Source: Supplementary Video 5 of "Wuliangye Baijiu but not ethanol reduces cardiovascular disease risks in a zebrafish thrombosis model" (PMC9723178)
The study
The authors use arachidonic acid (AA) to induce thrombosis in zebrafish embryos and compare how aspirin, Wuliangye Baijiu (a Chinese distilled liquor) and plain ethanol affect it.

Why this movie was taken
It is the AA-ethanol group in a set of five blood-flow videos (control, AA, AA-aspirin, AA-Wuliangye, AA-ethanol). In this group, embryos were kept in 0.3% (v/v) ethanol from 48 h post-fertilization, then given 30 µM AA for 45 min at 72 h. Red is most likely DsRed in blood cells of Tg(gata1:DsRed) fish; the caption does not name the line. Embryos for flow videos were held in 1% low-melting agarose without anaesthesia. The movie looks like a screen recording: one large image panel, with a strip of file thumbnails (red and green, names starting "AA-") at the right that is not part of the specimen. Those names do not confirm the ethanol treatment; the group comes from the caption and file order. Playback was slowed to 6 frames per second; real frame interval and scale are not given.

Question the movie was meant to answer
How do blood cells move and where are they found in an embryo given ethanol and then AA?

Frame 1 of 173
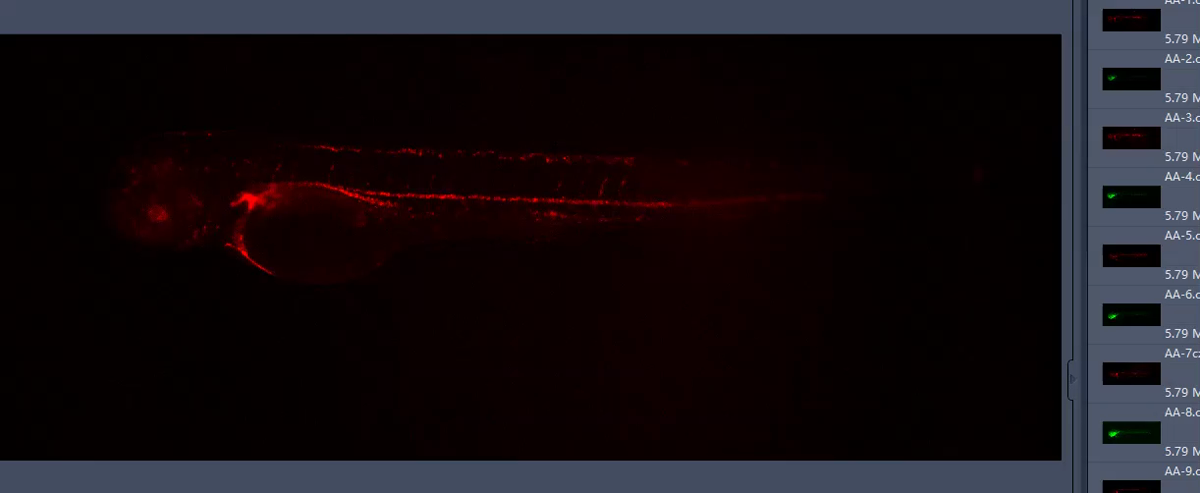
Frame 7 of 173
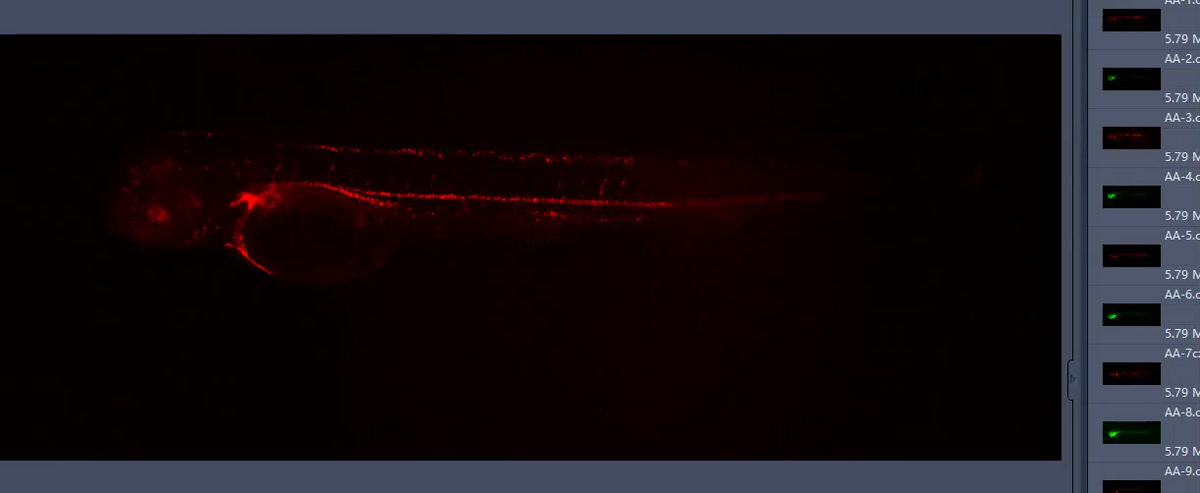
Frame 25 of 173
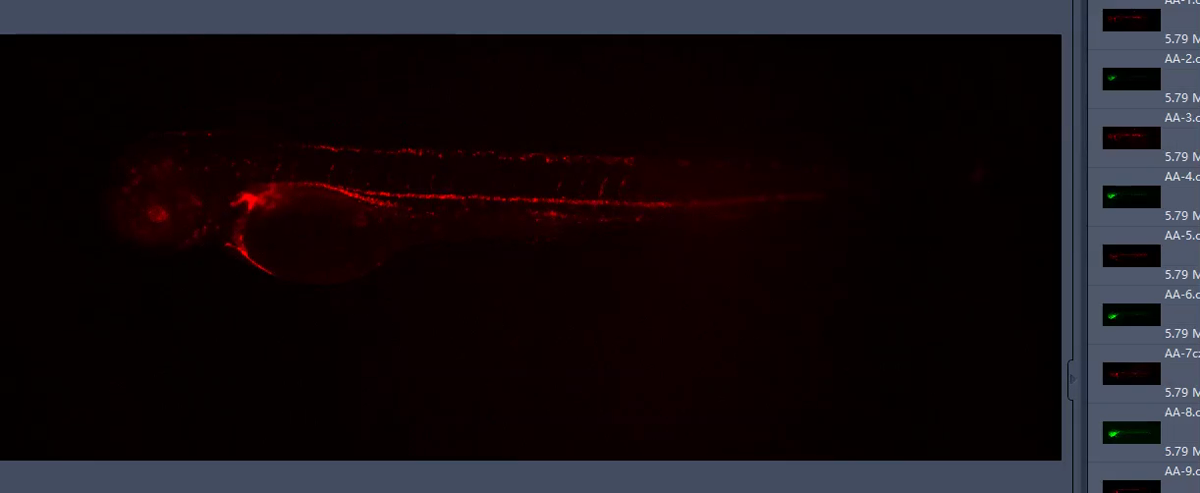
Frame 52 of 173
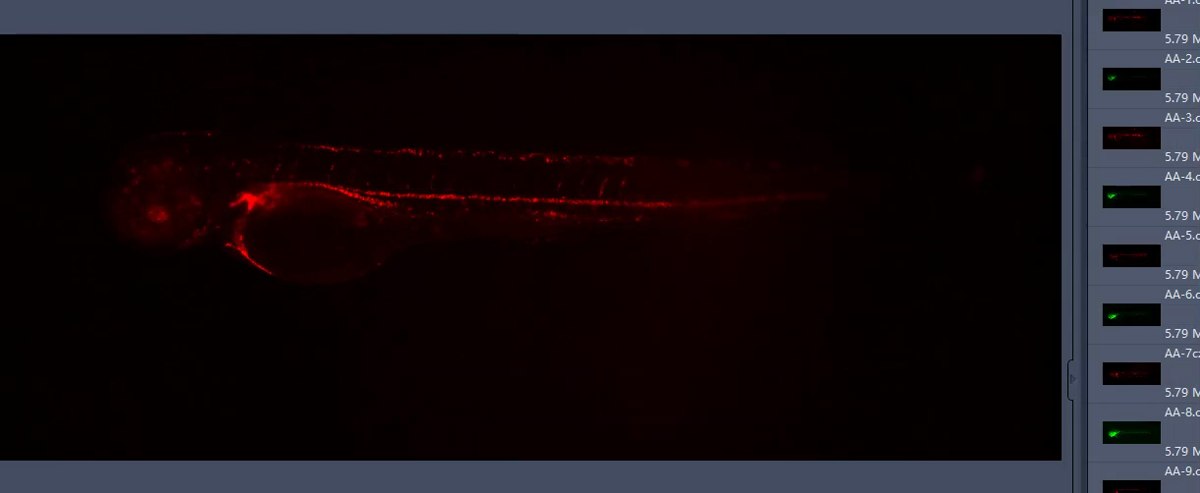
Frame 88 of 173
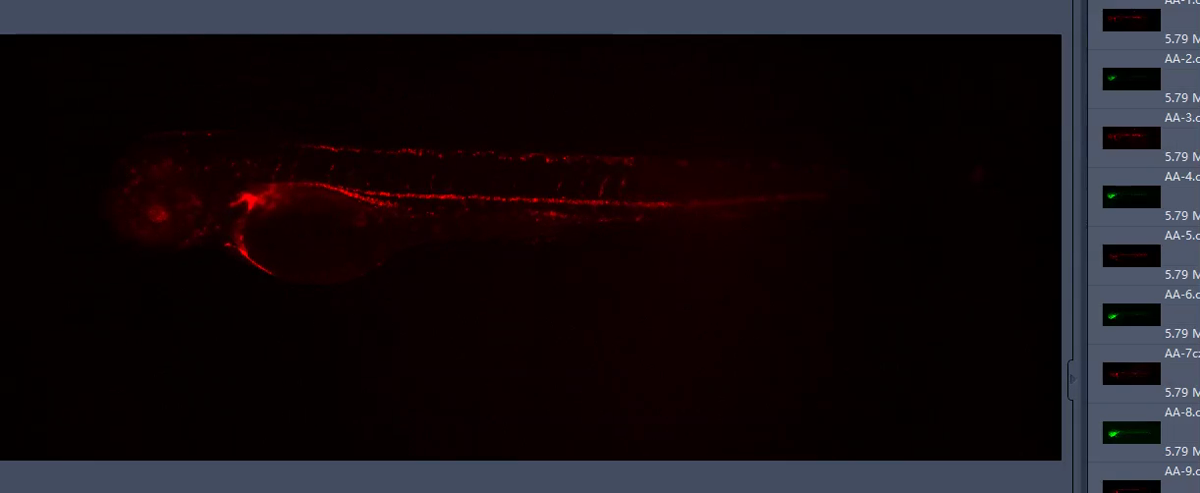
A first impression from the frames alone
Trunk-wide stasis with erythrocytes still spread through the vessels. Seen: the irregular bead order in the aorta, intersegmental and dorsal longitudinal vessels is the same from frame 1 to 172, with no filling, draining or rocking. Known from other work: AA thrombosis in larvae is usually read as erythrocytes collecting in the caudal vein and becoming scarce in the heart. Inference: loss of effective flow stranded cells where they were, which fits failing cardiac output or a central block better than one growing tail clot. A scoring method based on heart or tail erythrocyte signal would mix up pump failure and thrombosis. The companion AA embryo still has creeping trunk cells, so this embryo is the stiller one, but each group has one movie.

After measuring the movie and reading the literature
Blood stopped, trunk artery full, vein sparse
In the single ethanol-plus-arachidonic-acid fish embryo filmed, blood cells in three traced trunk vessels do not measurably move, and more of them lie in the main artery than in the main vein; whether the heart failed or vessels were blocked was not tested.

The cause of the stasis could not be tested: no film shows the heart wall, clots or vessel walls, and there is one AA-ethanol embryo.

The observation itself holds, in 1 of 1 AA-ethanol movies and 3 of 3 traced vessels. Beads in the aorta, cardinal vein and dorsal longitudinal vessel stay in place; displacement over 120 frames is below 0.04 pixel, and an imposed aortic drift of 0.005 pixel per frame was recovered. Most, not all, bead peaks matched within 1 pixel (aorta 30/34, dorsal 26/32, vein 16/16). Pattern correlation across the clip is 0.96 against 0.59-0.78 in the other four films. Intersegmental vessels look unchanged by eye only, and the tail is blurred.

The clip is probably not too short. Control hearts cycle about every 12 frames, so with shared settings it spans about 13 beats, and AA cells creep visibly over a similar number of frames. A paused recording is improbable, but my pixel-noise test did not exclude it.

The explanation is weaker. The reader proposed cells stranded in place by pump failure. Aorta-to-vein signal is 2.39 here and 0.35-0.75 in 4 of 4 flowing embryos, so the distribution differs from flowing circulation. That speaks against simple stranding, though this embryo was not filmed earlier. The bright veins next to the heart and the well-marked dorsal vessel complicate any simple arterial block. Near the heart no rhythm stands out above eye or trunk, yet residual amplitude there is higher than in either, and a heart with few labelled cells could beat unseen. Pump arrest, peripheral block and their combination remain open; I favour a combination at about 55%.

The paper already plots near-zero flow for AA and AA-ethanol (Fig. 1H). Its AA-ethanol trace has bursts (Fig. 1E) and its AA-ethanol still shows cells concentrated in the tail (Fig. 1D), so this film is not typical of every panel. The AA film moves although its group is plotted near zero, so that score need not mean standstill.

The nearest paper opened, PMC11051058, reports that AA lowers heart rate and flow together; PMC7982889 reports slow, discontinuous flow with caudal-vein accumulation. The reader's worry that heart/tail scoring mixes pump weakness with clotting is reasonable but not demonstrated here. What is left as new is a single-embryo oddity: stopped blood with an artery-over-vein distribution. Bright-field heart imaging with clot reporters in several larvae would decide it.

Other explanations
Peripheral obstruction downstream of the aorta alone: about 20%. For: full aorta, sparse PCV, the paper's reading. Against: no clot boundary seen, no rocking against a block, and the large veins/sinus by the heart are bright, so veins are not empty everywhere. Tail blurred.
Isolated pump arrest: about 15%. For: no rocking or clear rhythm; AA is reported to lower heart rate. Against: does not by itself predict the uneven fill; heart wall not visible.
Dead, dying or anaesthetised embryo: about 7%. Methods use 0.4% tricaine for still aggregation images, none for flow videos; no evidence of a mix-up, none to exclude it.
Still image or paused playback: about 3%. For: most changes fall on codec frames. Against: bright-pixel residual at the heart/sinus (SD 3.7) exceeds AA static tail (1.1), but the main trunk is also 2.5 and the aspirin tail 3.7, so this test does not exclude it.
Clip too short: unlikely, on the shared-settings assumption.

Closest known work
Nearest: PMC11051058 (passages opened): AA strongly lowers caudal flow velocity and heart rate together; authors say thrombosis can lower heart rate. Left as new: only the artery-over-vein cell distribution in one stopped AA-ethanol embryo.
PMC9723178 (source, opened): near-zero AA-ethanol flow plotted; vessel-by-vessel distribution and heart function not found.
PMC7982889 (passages opened): RBCs accumulate in caudal vein, flow discontinuous and slow, heart RBCs reduced. Differs: venous accumulation.
PMC10198549 (passages opened): near-identical assay with Tibetan tea and flow videos; same heart/tail scoring.
PMC11413934 (passages opened): hypoxia-induced cardiac arrest in larvae; passages seen do not map trunk RBCs.
PMC11509512 (search abstract only): AA model, treatment raises blood return and heart rate.

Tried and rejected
Loop or splice at frame 129: in all five movies, codec refresh.
Residual heart-region change as a heartbeat: no clear peak, but amplitude is above trunk and eye, so left open.
First AA kymographs: both traces overlapped the vein; redone with measured slopes.
Long-lag velocities for control, aspirin and Wuliangye: unreliable, not used.
Sharp fall in motion behind mid-trunk in AA and aspirin maps: tail block or image-quality edge, not interpreted.
Codec-residual test for a paused recording: inconclusive.
First Fig. 1D zoom missed the panel.

